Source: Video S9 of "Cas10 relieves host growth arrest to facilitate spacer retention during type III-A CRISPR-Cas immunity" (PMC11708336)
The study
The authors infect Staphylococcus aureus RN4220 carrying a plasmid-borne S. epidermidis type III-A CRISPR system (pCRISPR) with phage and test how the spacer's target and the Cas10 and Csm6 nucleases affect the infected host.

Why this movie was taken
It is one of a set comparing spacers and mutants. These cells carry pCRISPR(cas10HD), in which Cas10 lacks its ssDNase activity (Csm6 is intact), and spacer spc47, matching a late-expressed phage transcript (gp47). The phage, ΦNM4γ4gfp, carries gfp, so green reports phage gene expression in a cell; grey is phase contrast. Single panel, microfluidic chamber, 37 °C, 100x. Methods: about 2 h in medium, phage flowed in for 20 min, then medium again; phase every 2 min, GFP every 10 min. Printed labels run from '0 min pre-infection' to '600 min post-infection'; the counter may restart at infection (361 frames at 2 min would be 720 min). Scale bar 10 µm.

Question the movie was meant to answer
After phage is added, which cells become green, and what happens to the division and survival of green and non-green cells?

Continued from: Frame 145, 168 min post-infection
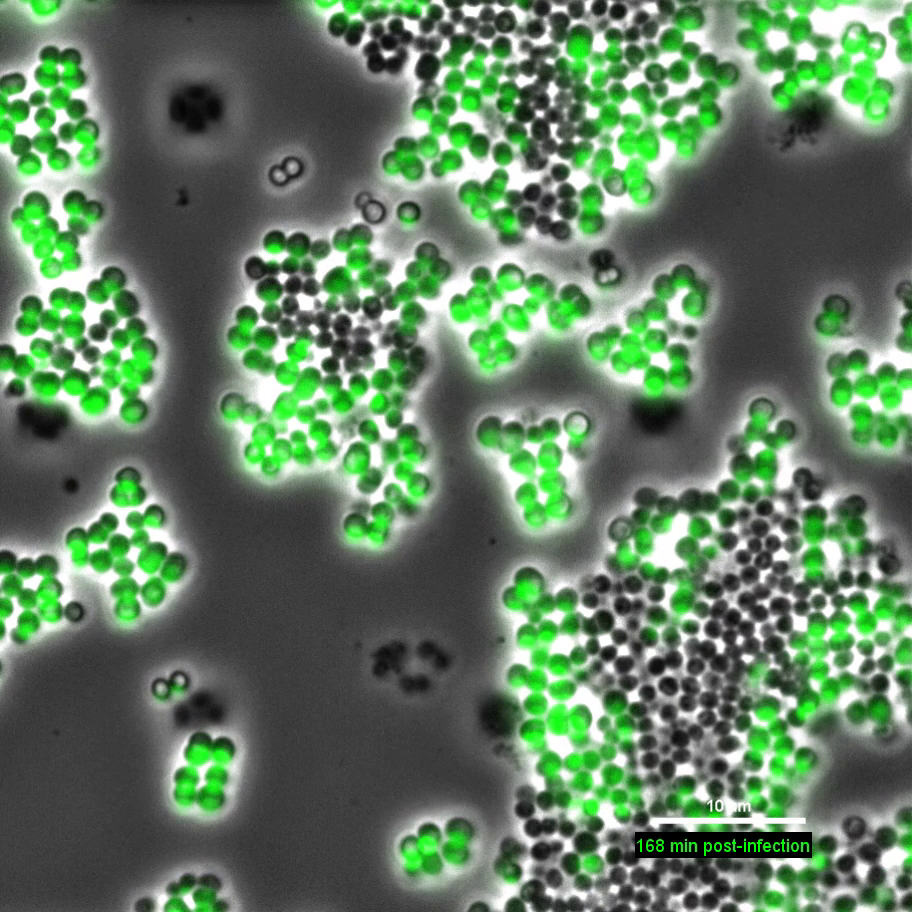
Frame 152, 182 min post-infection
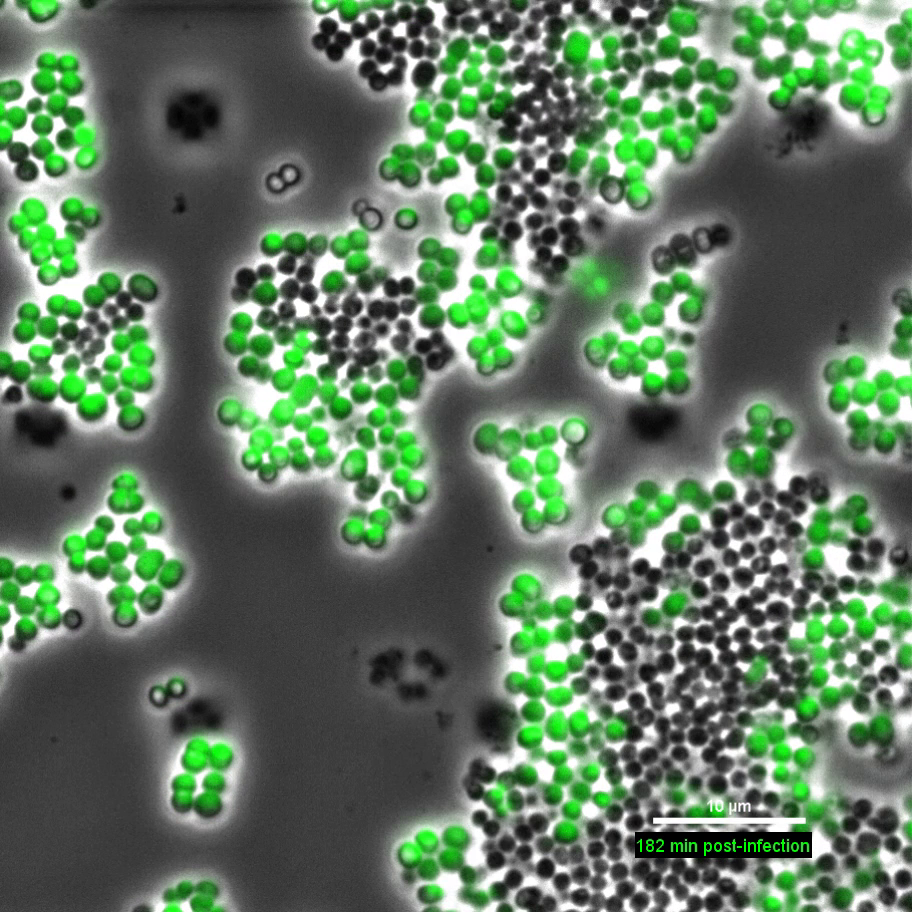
The GFP-negative lineages now use their growth to break out of the infected shells around them, while infected cells neither divide nor clear their reporter. The dark cores in the upper, left-central and far-left colonies reach their colony margins. The upper colony's dark prong pushes between the two central clusters, and at 180-182 min a few arrested cells and the dying pair are swept to the upper edge of the right-hand cluster. The diffuse GFP left behind is from the 180-min fluorescence image, so it is not evidence of lysis.

Cells that were sheltered inside colonies now sit at exposed edges and still show no GFP. Free phage is therefore probably scarce, through washout and low output from arrested hosts, rather than merely unable to reach them.

On the far right, a small GFP-bearing group is gone between 172 and 174 min, and only its stale GFP lingers until the 180-min image. The cells had arrived there only recently, by 156 min, and the dark specks at that spot were already present at 120 min, so the group most likely detached and washed away rather than lysed. Most other infected cells remain intact.

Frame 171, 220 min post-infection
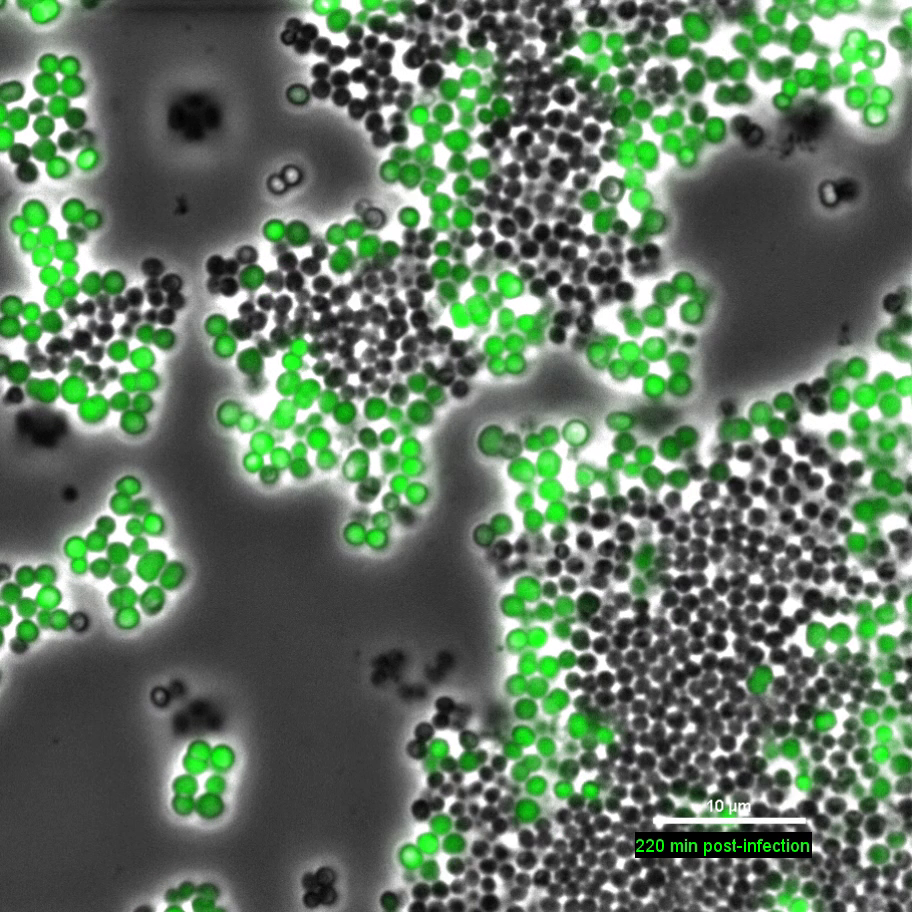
The uninfected or protected lineages are turning the chamber back into a growing population, with arrested cells as passive passengers. GFP-negative cells in the upper colony spread around the right-hand central cluster. The large lower colony fills its internal gap, fuses with the arrested cluster above it and breaks out along its left margin. Within its core, a lone GFP-positive cell stays single as small neighbours multiply around it, so local nutrient shortage is unlikely to explain its arrest. Despite this wide contact, the negative cores acquire no new GFP.

Isolated infected groups, such as the eight near the lower edge, still keep the same members. A few infected cells are lost: both members of the late-infected pair beside the lower-left support, already fading at 180 min, have lost nearly all GFP by the 200-min image, and their bodies then shrink and darken, probably through late death with leakage, without visible spread. The swept-up cells have mostly washed away. The diffuse GFP they left behind lasts only until the 200-min image replaces it, so it was a trace of where they had been, not released reporter.

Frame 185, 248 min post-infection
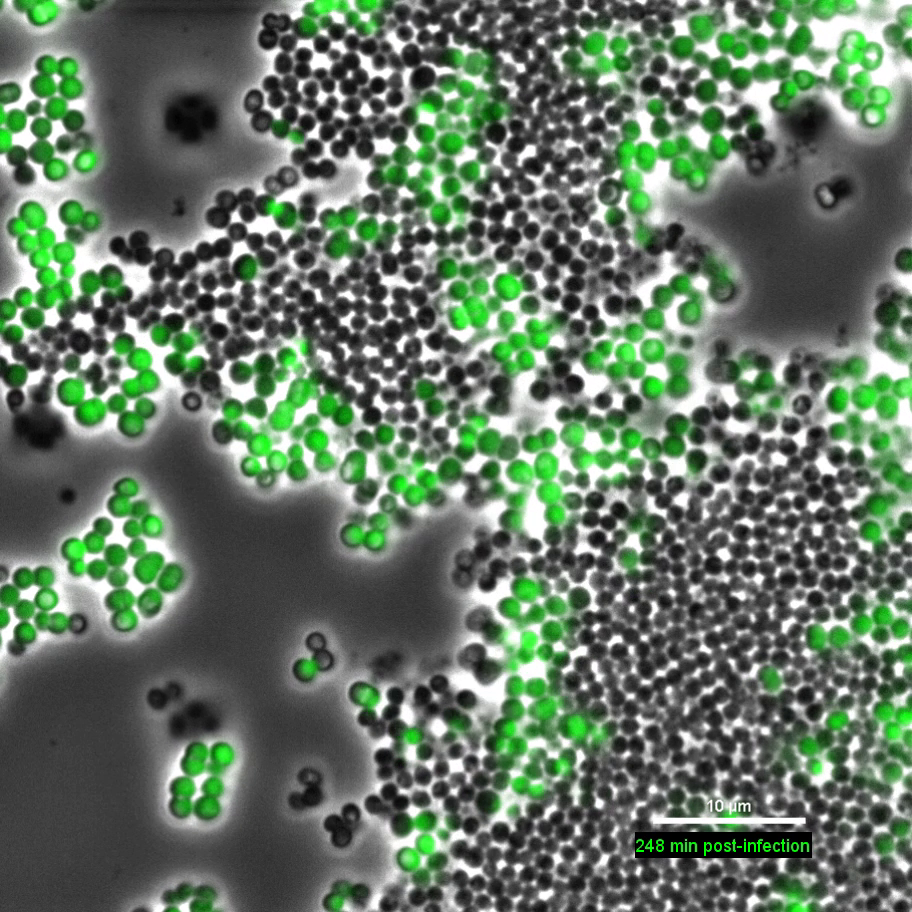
The GFP-negative lineages now knit the separate colonies into one growing population, while infected cells stay locked in arrest. Negative cells from the far-left and left-central colonies bridge the gap by about 234 min, and the space between the upper and large lower colonies is nearly closed by 248 min. Isolated infected groups, including the eight near the lower edge, neither add members nor burst. The negative cores still gain no obvious GFP, so phage output probably remains low.

At the right margin of the upper colony, advancing negative cells push a pale, enlarged cell outward. It looks unlabelled until 238 min and GFP-positive from 240 min, because only then is a new fluorescence image shown.

A small group in open space and an enlarged oval cell with a midline band beside the lower-left colony arrive by flow between 220 and about 230 min. The oval and one member of the group carry GFP in the first fluorescence image after arrival, at 240 min, so they were probably infected before they came and are not evidence of late infection here. Other arrivals, including a foursome, are GFP-negative. The lone infected cell in the lower core stays single and looks dimmer, so fading reporter has not meant renewed division.

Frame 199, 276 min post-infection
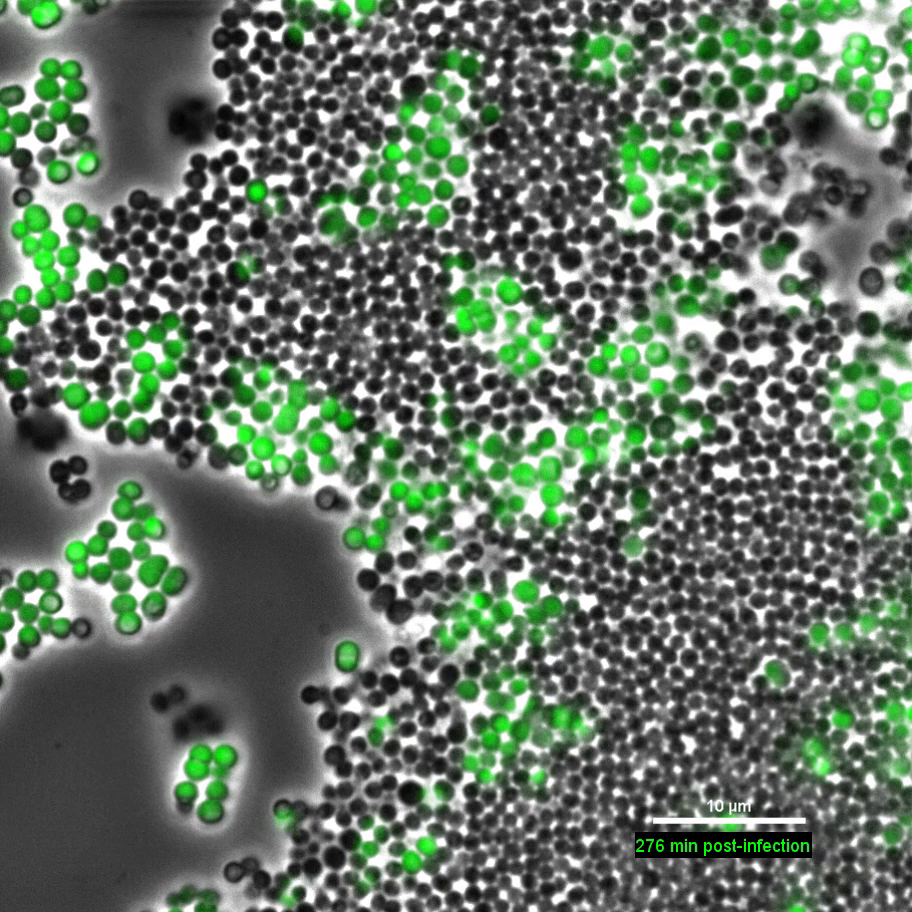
The GFP-negative lineages are closing the remaining gaps by division, breaking the arrested population into islands. The upper and large lower colonies fuse across most of their border, the right-hand space narrows sharply, and negative cells split the column of infected cells at the lower colony's left side. The cells themselves show the column buckling outward abruptly between 246 and 252 min, although the split becomes visible in GFP only at 260 min. Accumulated growth pressure probably shoved the infected cells apart rather than any of them resuming division.

Several enlarged cells pushed into the right-hand space look unlabelled at 258 min and GFP-positive from 260 min. They are probably infected cells seen before the fluorescence image caught up, not new infections. The negative cores still gain no obvious GFP, consistent with little phage release from arrested hosts.

Arrest continues to leak cells: one corner member of the eight near the lower edge shrinks abruptly between 258 and 260 min and has no GFP at 260 min, so it probably lysed. It is half of a septated infected cell whose other half stays intact. The open-space group drifts off by 258 min.

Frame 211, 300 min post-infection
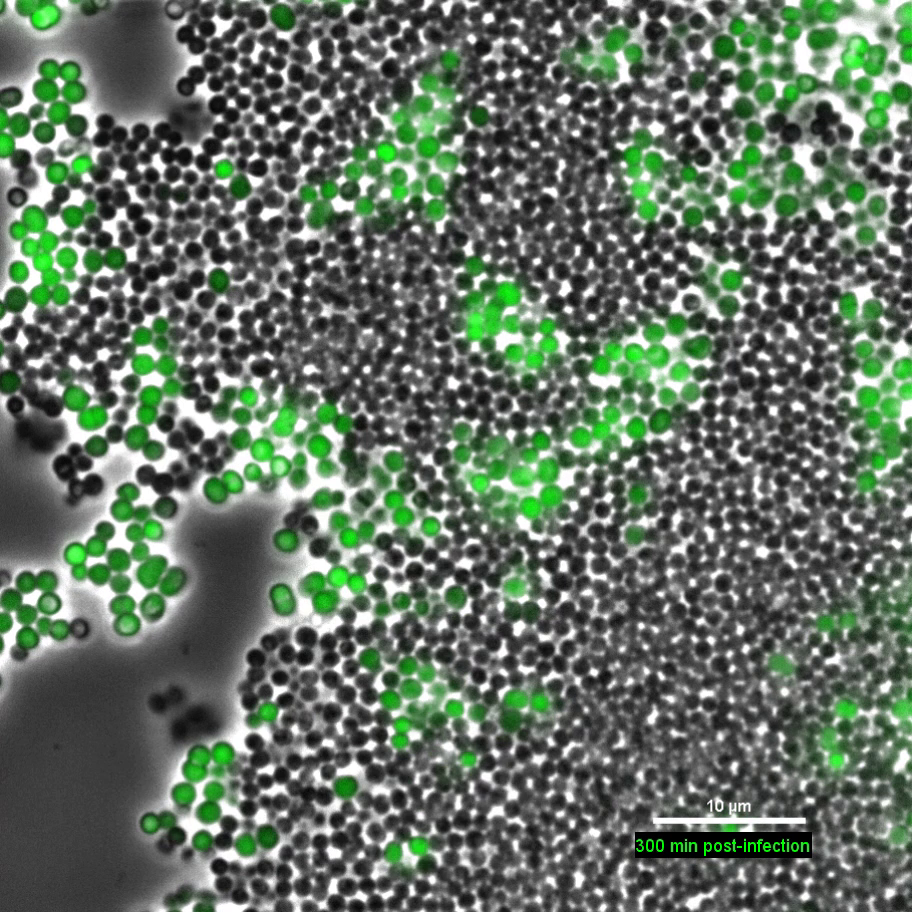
The GFP-negative lineages have nearly filled the chamber, while arrested cells are displaced without visibly multiplying. Dividing cells close the right-hand gap and advance the lower colony's left margin until it meets the infected group near the lower edge. That group keeps its remaining members; the extra GFP-positive cells beside it were probably pushed in by the front. Elsewhere, infected clusters loosen as small negative neighbours spread between them. Negative cells bordering infected ones still show no clear new GFP at the 300-min image, so productive phage spread remains unlikely.

One enlarged GFP-positive cell at the left margin carries a pale midline band at 276 min yet remains a single oval at 300 min. It looks unlabelled around 290-296 min only because it moved since the 280-min fluorescence image, and its GFP is back in place at 300 min. It may be arrested after starting a septum but before separating its daughters.

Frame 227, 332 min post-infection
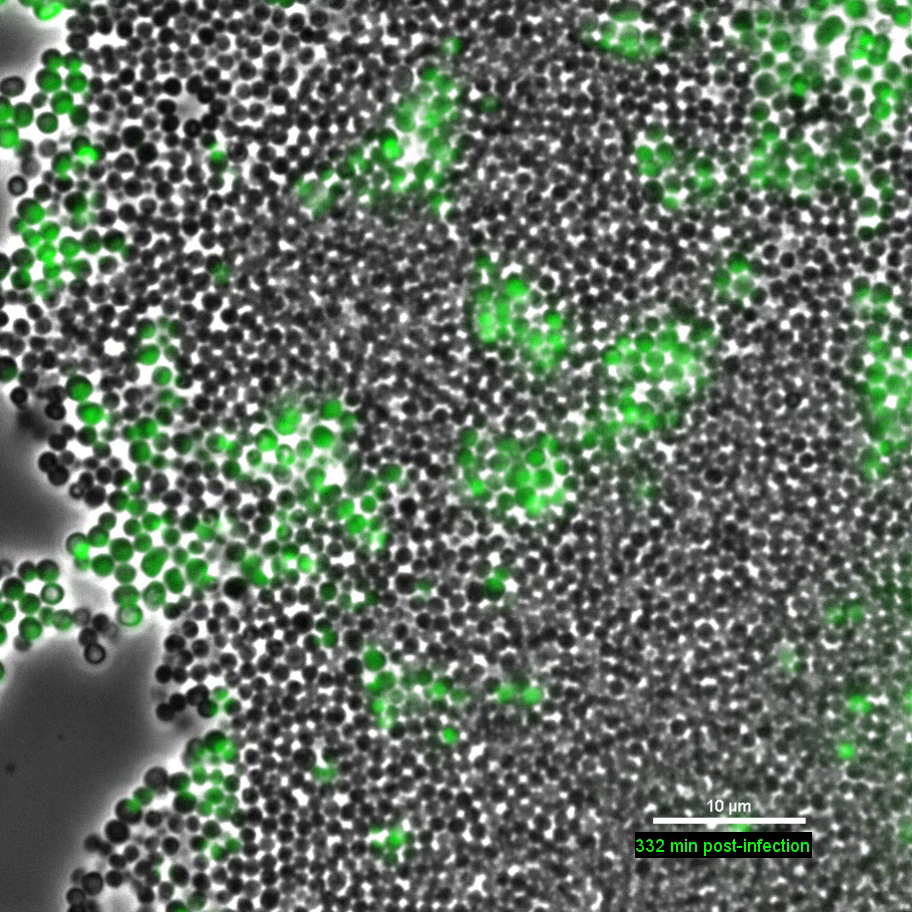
The GFP-negative lineages close most of the remaining open space, and the arrested infected cells are left as islands in a nearly continuous lawn. Negative cells cross the channel to the left-central infected group in a rapid advance between about 310 and 322 min. They also fill most of the upper-left gap. Individual divisions need not be that fast: pressure from growth throughout the packed lawn probably drives the edge outward, pushing many cells at once.

The infected clusters in the centre keep nearly the same arrangement, and single GFP-positive cells within the lower colony stay single. The advancing front surrounds the group near the lower edge without it visibly multiplying. When GFP refreshes around 320 min, the neighbouring negative cells show no clear new expression, so phage spread still looks minimal after more than five hours. Smeared signal at 332 min is lag from that image, not released GFP.

The oval cell with the midline band is lost in the moving front after 310 min, so its fate is unresolved.

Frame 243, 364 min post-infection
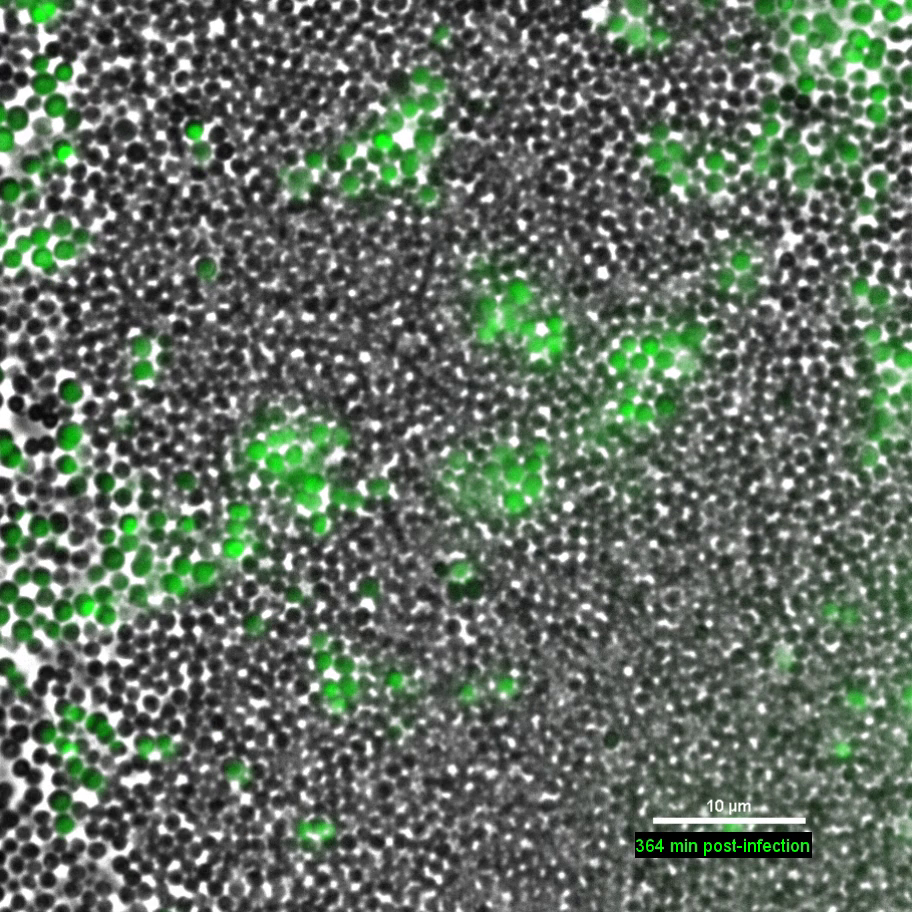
The GFP-negative lineages have now filled the last open space, so arrested infected cells sit scattered in a continuous lawn. Between 332 and 358 min the lower-left gap shrinks to a sliver, and by 364 min it is closed. The infected group at that margin is carried about 10 µm outward and loosened as negative cells come between its members, but it does not visibly multiply. Dispersal here is therefore passive, driven by neighbours' growth.

Movement is graded: cells near the open margin travel and spread most, while those in the dense lower-right lawn hardly move. Packed cells probably grow more slowly under crowding or nutrient shortage, although stacking could hide some growth. Stacking may also explain why the central infected clusters now show fewer sharp cells within a haze, so loss of signal there need not mean lysis.

When GFP refreshes, by 364 min, negative cells bordering infected ones still show no clear new expression, so phage spread remains undetected after six hours.

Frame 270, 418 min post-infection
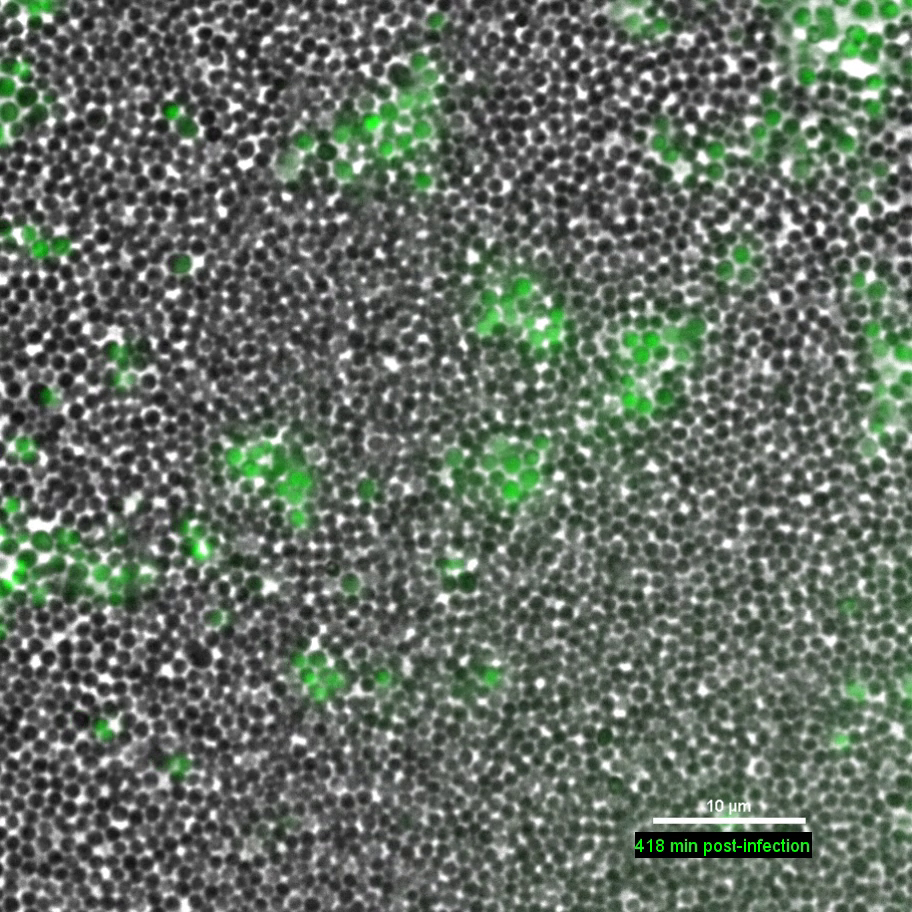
The uninfected or protected lineages have packed the chamber, and from about 380-400 min the centre and right of the lawn are nearly still. On the looser left side, growth of negative cells keeps pushing outward, still by more than 1 µm in places between 400 and 418 min. It carries infected cells roughly 2-4 µm and takes the scattered group at the lower-left margin out of view by 400 min, so their disappearance is export, not lysis. Crowding, with probable nutrient limitation, may now slow division over much of the lawn, so lack of growth can no longer by itself distinguish arrested from protected cells.

The central infected clusters keep nearly the same arrangement, and some hazy members look sharper again, supporting my view that focus or stacking hid them. Infected cells show no clear recovery, and their negative neighbours no clear new GFP. The faint haze at lower right is too diffuse to count as infection.

Attrition may continue: an infected pair near the lower edge, labelled at 380 min, has lost nearly all its signal at the 400-min image without leaving the field, through late death or movement out of focus.

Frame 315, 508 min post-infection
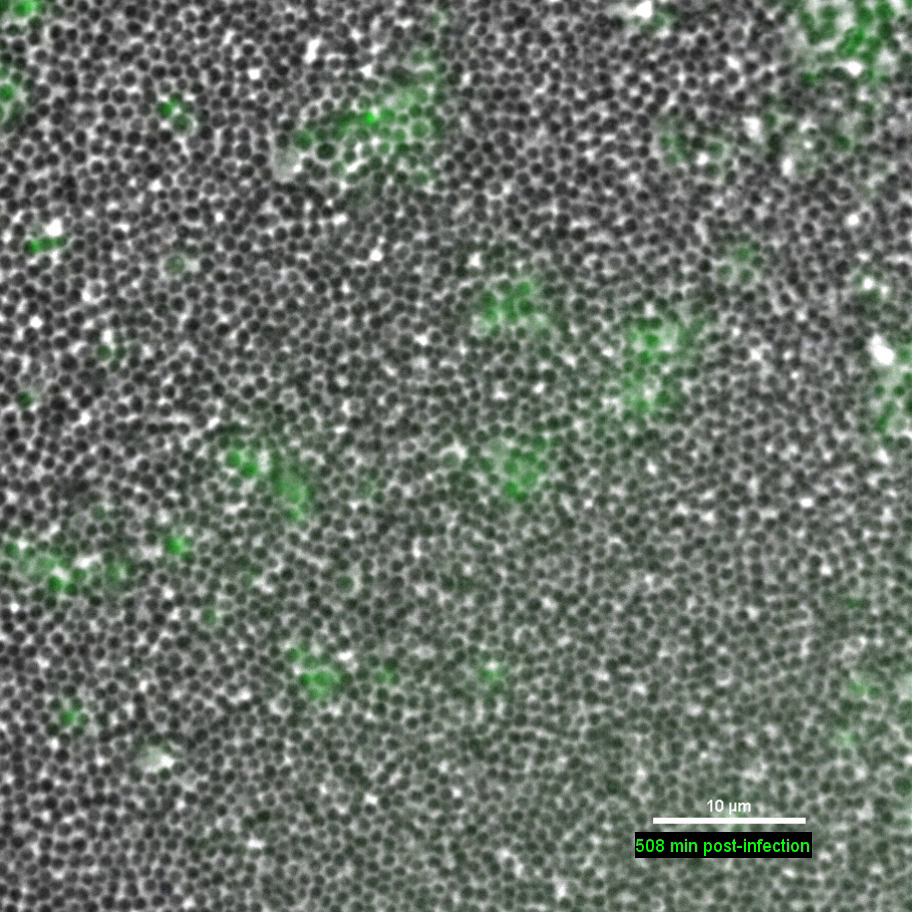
The GFP-negative lineages finish packing the lawn and then nearly stop, while most visible infected cells persist without recovering. On the left, small dark cells fill the remaining gaps mainly before about 450-460 min, carrying infected cells only about 1 µm or less outward and some out of view; after about 480 min the lawn hardly moves anywhere. The negative cells there now look smaller, as expected if division outpaces growth when nutrients run short, though softer focus could exaggerate this.

The central infected clusters hold their positions, but GFP dims and blurs. Without division to dilute it, this could reflect bleaching, protein turnover, leakage or stacking. Attrition continues: near the lower-left margin, one infected cell loses over a third of its GFP between 420 and 440 min and about two-thirds by 500 min, turning pale as it does so, probably through slow late death. Pale patches also appear in right-hand infected groups, from lysis or lifting. Neighbouring negative cells still show no clear new GFP, so phage spread remains undetected.

